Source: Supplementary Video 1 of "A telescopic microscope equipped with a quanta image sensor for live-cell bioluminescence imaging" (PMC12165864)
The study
The authors build a microscope for bioluminescence around a quanta image sensor camera and compare it with a conventional bioluminescence microscope, using living cells that carry luciferase reporters.

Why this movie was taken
It is the conventional-microscope half of a side-by-side comparison (LV200-type setup, 100× oil objective, EMCCD camera). The cells are immortalized mouse embryonic fibroblasts stably expressing NanoLuc luciferase fused to CD63, a tetraspanin used as a marker of exosomes and the multivesicular bodies they come from. Nano-Glo Live Cell Substrate was added within 5 min before imaging; there is no excitation light and no drug treatment. Single panel; the colours are a pseudocolour scale of light intensity (dark purple low, pale yellow high), not separate markers. Exposure 2 s per frame; the printed clock runs from 00:00 to 05:00, apparently min:s. Scale bar 100 µm. The movie was denoised with a neural network (Noise2Noise, with targets averaged over seven neighbouring frames).

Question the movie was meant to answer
What CD63 signal can be seen inside and between the cells with this microscope, and does it change over time?

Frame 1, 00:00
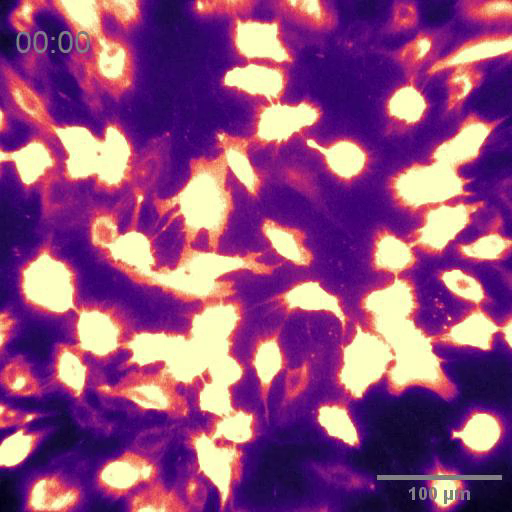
These mouse embryonic fibroblasts make their own light: NanoLuc fused to CD63 oxidises the newly added substrate, so brightness reports where the fusion protein sits, how much there is and how well substrate reaches it. From other work, CD63 cycles between the plasma membrane and late endosomes. Inward budding of the endosomal membrane loads it onto small vesicles, and when these multivesicular bodies fuse with the cell surface the vesicles escape as exosomes. The movie asks whether that traffic, inside and between cells, can be followed over five minutes without stimulation.

At the start the reaction is already running, and cells differ greatly in output, probably because they express different amounts of the fusion, although substrate uptake and cell thickness may contribute. The brightest cells saturate the display, hiding their endosomes. Several dimmer, spread cells show a darker centre, probably the nucleus, ringed by stronger signal, as expected for perinuclear endosomes. CD63 also marks thin processes, some bridging neighbours, and fine spikes at cell edges, consistent with a plasma-membrane pool. Some cells are rounded, two with a short, blunt process; they may be poorly attached or retracting. A few faint puncta lie between cells, notably in the right-hand cluster; they could be released vesicles, membrane left by retracting cells, or endosomes in a very dim cell.

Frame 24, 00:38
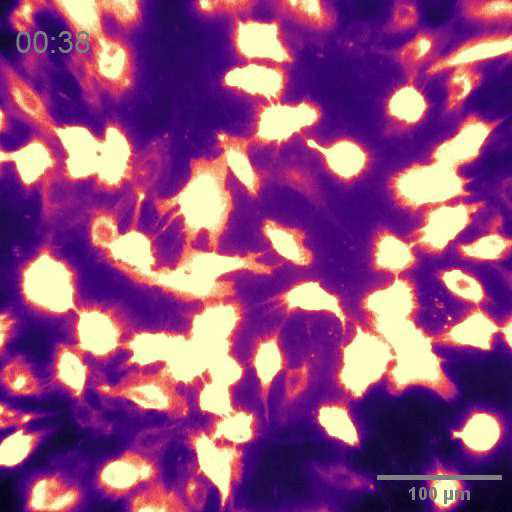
Most fibroblasts hold steady over these 38 seconds, but a few dim margins already move. A thin lobe of a dim cell in the upper-left group draws in by about 2 µm, and the CD63-rich tip of the straight process on the left shifts by nearly as much. The thin bridges, the edge spikes and the blunt processes on the two rounded cells stay in place. Fibroblasts typically crawl a micrometre or less per minute, so the lobe is probably retracting rather than crawling. The dimmer cells keep similar output, suggesting substrate supply and NanoLuc activity are roughly balanced; saturated cells cannot be judged.

The CD63 puncta in the right-hand cluster, and those in the faintly lit area beneath the arched cell, keep their arrangement. A freely diffusing exosome would probably travel many micrometres in this time and blur within one exposure, so these spots are more likely held: endosomes in very dim, spread cells, or vesicles and membrane remnants stuck to the substrate. The faint sheet of signal around the spots beneath the arched cell favours endosomes there. No release is seen, although denoising could hide brief, fast movements.

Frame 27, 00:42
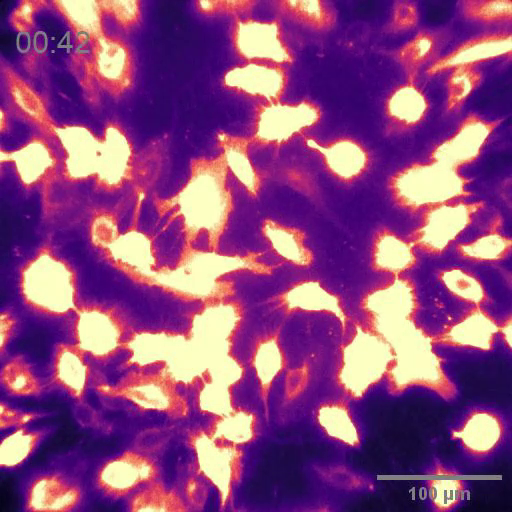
The fibroblasts do not visibly change over these four seconds. Their edges, the thin bridges in the right-hand cluster and the blunt process on the isolated round cell all stay in place, and the dimmer cells emit as before, so substrate turnover by NanoLuc-CD63 is still steady.

The short interval does bear on endosome transport. In other cells, motors pull late endosomes along microtubules in runs of roughly a micrometre per second, separated by long pauses. A sustained run here could carry an endosome a few micrometres, yet the distinct CD63 puncta in the right-hand cluster and beneath the arched cell keep their positions. If they are endosomes, they are probably paused or tethered; vesicles or membrane remnants stuck to the substrate would look the same, so their identity stays open. Short back-and-forth steps could be lost in the denoising, and no fusion or release is seen.

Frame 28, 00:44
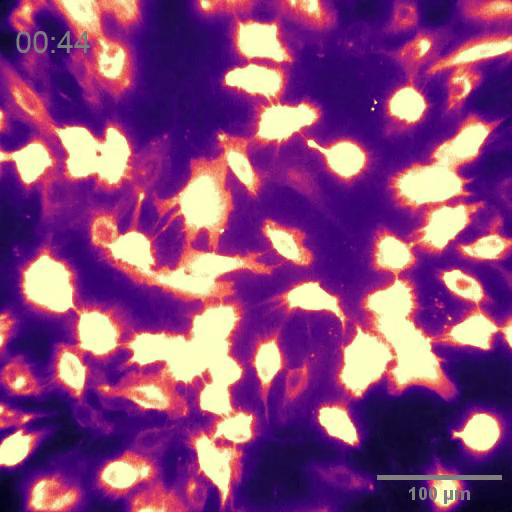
The fibroblasts probably did not change their physiology in these two seconds, although many appear slightly dimmer together. Separate cells have no obvious way to cut CD63 expression, substrate uptake or NanoLuc turnover in step this fast, and substrate depletion should be gradual, so a shift in detection or image scaling is likelier. The dip is still useful: several spindle-shaped cells drop just below display saturation and show a darker centre, probably the nucleus, which a membrane protein like CD63 cannot enter.

Sharp, intense specks also appear beside the round cell at upper right and at the lower edge of the large central cell. Exosome release could in principle place CD63 outside a cell, but single vesicles should be far dimmer than these specks, and distant cells have no reason to release together. Cosmic-ray hits on the camera are more likely. The older puncta, bridges and cell outlines stay put, with no convincing endosome transport or fusion.

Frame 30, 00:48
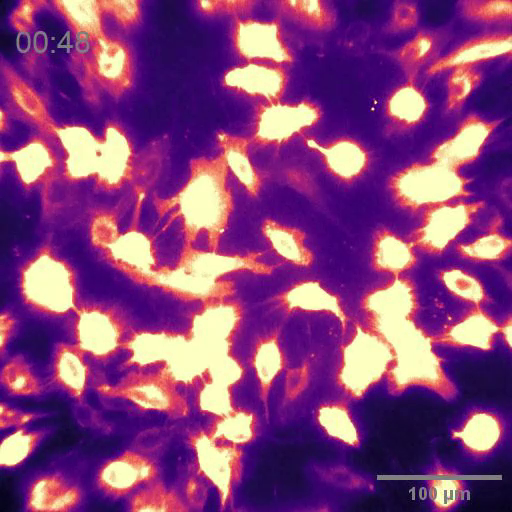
The fibroblasts do not measurably change over these four seconds. Their dimmer output has not recovered, and spindle-shaped cells still show their darker centres. Bright and dim cells are all lowered by a similar fraction, about 7%, which fits a change in image scaling better than less NanoLuc turnover or substrate uptake.

On the left, a straight process rising from a very bright cell keeps its CD63-rich tip, and the thin strands between that cell and its larger neighbour stay straight and attached, as if under tension. The tip could hold endosomes or simply more folded membrane. In other migrating cells, tetraspanin-rich swellings called migrasomes form on retraction fibres (PMC9950420), but nothing here shows this process being left behind by movement.

The intense specks beside the upper-right round cell and below the large central cell have stayed fixed since 00:44. Freely diffusing exosomes would have moved. A cosmic-ray hit on one exposure could persist like this if the denoising spreads it over neighbouring frames, so these specks still need no CD63 vesicle to explain them.

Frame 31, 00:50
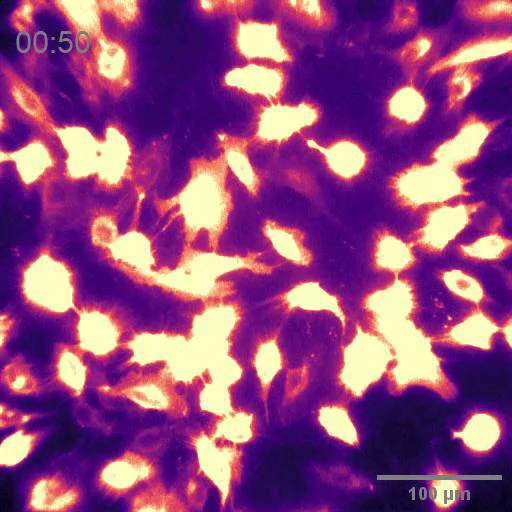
The fibroblasts themselves probably did nothing new in these two seconds. Many cells return together to their earlier output, and several spindle-shaped cells saturate again, hiding most of their darker nuclear regions. Renewed substrate uptake or NanoLuc turnover would be unlikely to switch back in separate cells at once.

The intense specks beside the upper-right round cell and below the large central cell vanish in the same interval. They came with the dip and left with it, after only three recorded frames, so one detection or processing cause probably explains both: cosmic-ray hits carried through the denoising that also shifted image scaling. CD63 vesicles need not be invoked.

The dimmer CD63 puncta beneath the arched cell and in the right-hand cluster outlast the specks and keep their places, which supports real, held membrane structures. The strands between cells also stay attached, and no convincing transport or release appears.

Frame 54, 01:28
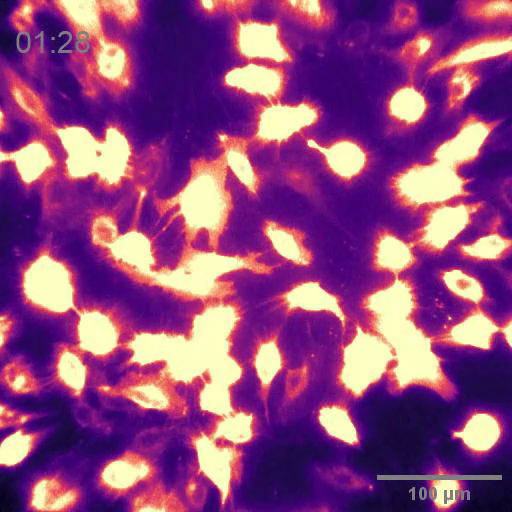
Several fibroblasts are now pulling in or being pulled, even though most bright cells stay put. On the left, the CD63-rich tip of the straight process moves about 2.5 µm away from its bright cell toward the dim cell above, roughly 4 µm per minute, while its base stays attached. The process could be growing, or the dim cell could be drawing a tether with it. In the upper-left group, the dim cell's lobe shortens by another 2–3 µm and CD63 signal gathers into a compact bright spot at its end, as if membrane is folding up during retraction.

The flank of the large right-hand cell that faces its neighbour also dims in a narrow notch. The blunt processes on the two round cells and the other bridges persist. Unsaturated cells lose only about 1–2% of output, so NanoLuc-CD63 still has ample substrate.

The puncta in the right-hand cluster and beneath the arched cell keep their positions to within a micrometre, including the fainter ones. Held endosomes or stuck vesicles and membrane both still fit. No exosome release is evident.

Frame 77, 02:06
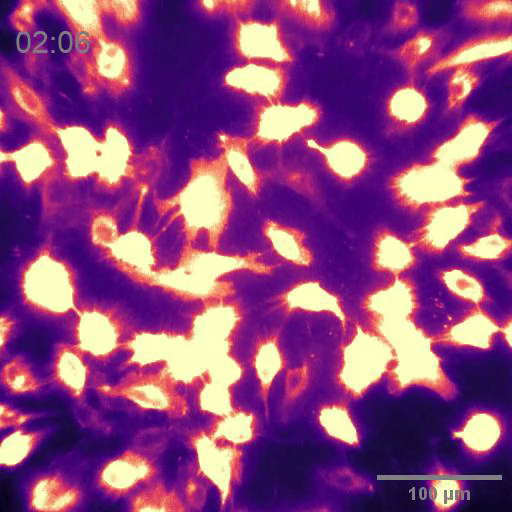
Retraction spreads to more fibroblasts over these 38 seconds. The notch in the flank of the large right-hand cell deepens while the outer outline and edge spikes stay in place, which fits the cytoplasm there thinning or drawing toward the cell body. On the left, the process tip advances almost 3 µm further, and the upper-left lobe shortens by about as much.

Below the bright cells at upper centre, a thin CD63 strand swings by about 2 µm to a nearly upright line and now meets a dim, spread cell. Inside that cell, the perinuclear CD63 focus becomes brighter than its surroundings, perhaps because endosomes cluster or the cell body thickens as it contracts. Near the upper-right round cell, the broad web joining it to a dim neighbour starts to narrow.

Unsaturated cells are now about 3% dimmer than at the start, and a few spindle-shaped cells show their nuclear region more clearly, consistent with a slow loss of substrate.

All the puncta in the right-hand cluster, bright and faint, hold their places, so they are probably tethered. No exosome release is evident.

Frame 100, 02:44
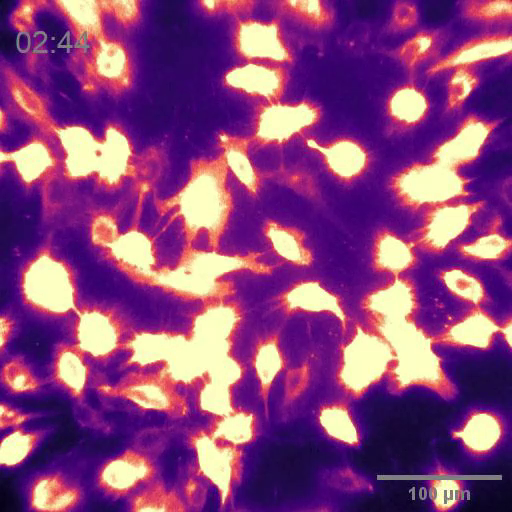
The fibroblasts keep contracting locally over these 38 seconds. The notch in the large right-hand cell continues to widen slowly, so thinning or retraction of that flank remains the best reading. The process on the left lengthens by another 2–3 µm, and its CD63-rich tip becomes less bright, as if the swelling is being stretched or is losing contents. The web beside the upper-right round cell narrows further toward a strand, which suggests tension between the two cells.

The strand reaching the dim, spread cell stays upright and attached, and that cell keeps its brighter perinuclear focus, so the contact lasts at least this long. The blunt processes of the round cells persist.

Unsaturated cells have now lost roughly 5% of their starting output, and the spindle-shaped cell beside the right-hand puncta shows its nuclear region a little more darkly. This strengthens the suggestion of gradual substrate loss, though reduced NanoLuc activity would look the same.

The puncta in the right-hand cluster and beneath the arched cell stay put while dimming slightly with the cells. There is no motor-driven run, and no fusion or exosome release is evident.

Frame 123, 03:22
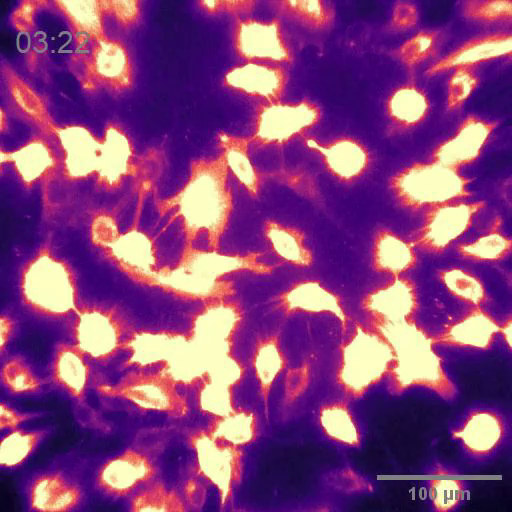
The fibroblasts continue to draw in, with the clearest withdrawal at the lower-left edge of the field, where a cell containing bright CD63 compartments pulls its tail back by several micrometres. The large right-hand cell's notch deepens and now looks streaked, as expected if retraction fibres or folds span a thinning region. The process on the left advances more slowly, about 1.5 µm, and its CD63-rich tip keeps fading.

Other links stay stable. Two bright cells on the left remain joined by a short, straight CD63-bearing bridge, and the rounder of the pair keeps its fringe of fine spikes. Filopodia in other cells often extend or retract by micrometres within a minute, so these are more likely retraction fibres still anchored to the substrate. The bridge could be a stretched adhesion or a link left after division. No CD63 packet visibly passes along it.

The slow dimming reaches about 6% of the starting output, still consistent with substrate loss.

In the right-hand cluster, the lower of the two brightest puncta creeps by less than a micrometre and the rest hold still, which fits attached structures. No endosome run or exosome release is evident.

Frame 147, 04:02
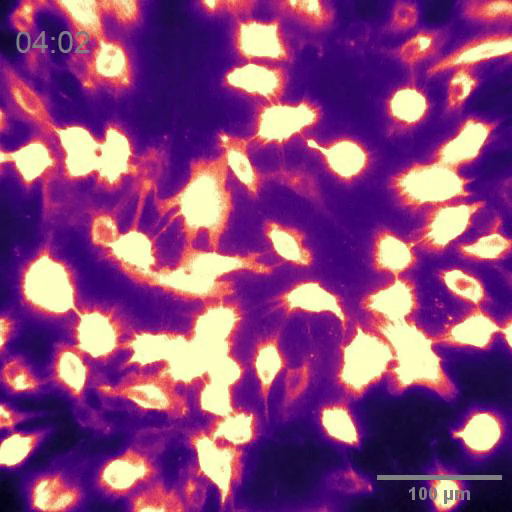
Contraction now reshapes bright fibroblasts as well as dim ones. In the stack of bright cells at upper centre, the blocky top cell shortens its pointed corner by about 2 µm. In the upper-right pair, the joined region thins as the upper cell's near end draws back. The cell at the lower-left edge keeps withdrawing from the field. Each loss is local and exceeds the general dimming, so retraction explains it better than substrate loss alone. The common cause is unknown; handling or solution exchange could have triggered it.

On the left, the process advances only slightly more, and its faded tip now lies among strands near the dim cell above. The left-hand bridge and its neighbour's spikes stay anchored.

Unsaturated cells are about 7% below their starting output. In another system, NanoLuc with furimazine kept over 95% of its light for 7 minutes (PMC11878008), so the fall here is somewhat faster.

In the faint cell below the arched one, the CD63 ring keeps the same heavier flank it has had throughout, consistent with a stable perinuclear pool. The puncta there and in the right-hand cluster keep their places. No exosome release is evident.

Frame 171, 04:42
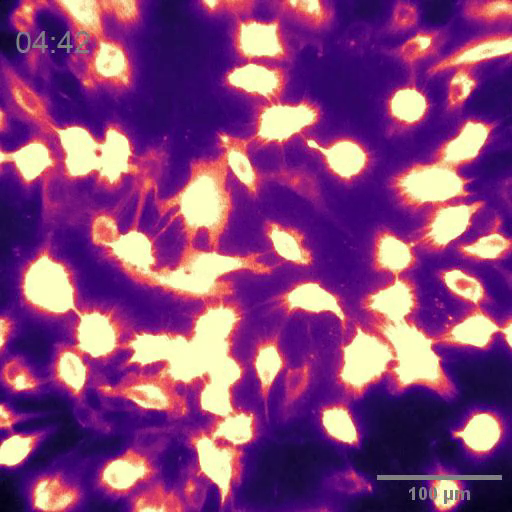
Some fibroblasts keep retracting through these 40 seconds while others settle. The blocky top cell at upper centre pulls its corner in by another 2–3 µm, leaving a blunter edge. In the upper-right pair, the joined region loses more signal and now looks like a gap bridged by residual membrane, although the cells are still linked. The notch in the large right-hand cell deepens little further, and the tip of the process on the left has stopped advancing. Whatever drives contraction is therefore not acting in step across cells.

Unsaturated cells are about 8% dimmer than at the start. The loss is shared, so reduced substrate or NanoLuc activity is likely, but it is too mild to hide the CD63 pattern.

In the faint cell below the arched one, CD63 remains a ring with one heavier flank. The dimmer spindle-shaped cell beside the right-hand puncta keeps a dark, probably nuclear, region within a CD63-rich ring, consistent with a stable perinuclear endosome pool.

The puncta in that cluster all remain in place, again favouring tethered structures over free exosomes. CD63 is detectable within cells and on strands between them, but its vesicle traffic and release remain unresolved here.

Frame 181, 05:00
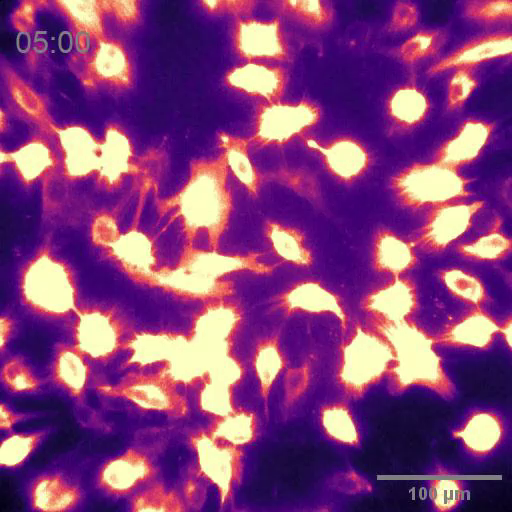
The fibroblasts change little over these last 18 seconds. The shortened corner of the blocky top cell, the thinned contact in the upper-right pair and the notch in the large right-hand cell all keep the shapes they had reached, and the isolated round cell keeps its blunt process. Unsaturated cells end about 9% below their starting output, so NanoLuc-CD63 still has usable substrate at five minutes.

The right-hand puncta are all still present, faint ones included. The last frame looks grainier, perhaps because denoising has fewer neighbouring frames there, and this makes the dim spots harder to see. Nothing spreads outward from them, so neither fusion nor release is indicated. The lower of the two brightest has crept only 1–2 µm since the start.

Overall, the visible changes are cell-shape changes: margins retract, contacts thin, and CD63-bearing strands are left or pulled taut between cells. The CD63 puncta do not travel. Short endosome steps and single-exosome release could pass unseen, and saturation hides the interiors of the brightest cells.

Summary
NanoLuc-CD63 oxidises the added substrate, so brightness combines fusion-protein level, location and substrate access. From other work, CD63 cycles between the plasma membrane and multivesicular bodies, which release exosomes. Signal fills cell bodies, often around a darker, probably nuclear centre, and marks bridges, spikes and a few puncta.

Most cell bodies keep their position, but many margins draw in. A dim upper-left cell retracts a lobe by about 13 µm, mostly before 02:44, gathering CD63 at its end. The CD63-rich tip of a straight process on the left moves about 12 µm away from its base, fades, and stops near 04:00. The flank of a large right-hand cell develops a streaked notch. A web beside the upper-right round cell narrows by about half. A strand swings upright and meets a dim, spread cell by about 02:06. After 03:22, the blocky cell at upper centre shortens a corner and the upper-right pair's contact thins. Unsaturated signal falls by about 9% overall, perhaps from substrate loss. The puncta dim slightly but persist in place. The shared dip and specks at 00:44–00:48 are probably detector and processing effects.

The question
The movie answers this partly. Inside cells, CD63 shows as perinuclear rings or diffuse signal in dimmer fibroblasts (00:00, 05:00), while saturation hides the interiors of the brightest. Between cells, it marks bridges, webs, spikes and held puncta (00:00, 01:28), which could be endosomes in dim cells, vesicles or membrane remnants.

The signal does change over time, mainly because cells change shape and because output slowly falls (compare 00:00, 02:44 and 05:00). No endosome could be followed on a directed run, and no exosome release or transfer is shown. The quanta-image-sensor movie of the same cell type (Supplementary Video 2) shows many more puncta and fine strands between cells, and its legend reports diffusing particles, although it is a different field. Traffic is therefore unresolved here, not shown to be absent.

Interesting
The left-hand process lengthens at about 4 µm per minute between 00:50 and 02:44, then slows and stops. Its base stays fixed and its tip follows the dim cell above, so it may be a tether pulled by that cell rather than an active protrusion. I am confident it lengthens, less so of the cause. Imaging actin and microtubules, with and without actin inhibitors, would test this.

Retraction appears in several cells at different times and exceeds the general dimming. It leaves CD63-marked strands that resemble retraction fibres. Contraction or weakening adhesion could cause it, perhaps after handling or solution exchange, but no untreated period was filmed. Unsaturated exposures with a membrane label, a longer rest before filming and a myosin inhibitor would separate these.

The right-hand puncta keep the same arrangement for five minutes; only one creeps by 1–2 µm. They are therefore held, but whether inside a dim cell or on the substrate is unknown. A pH-sensitive CD63 reporter under TIRF, which detects fusion in other cells (PMC5839777), and a membrane label would tell these apart.

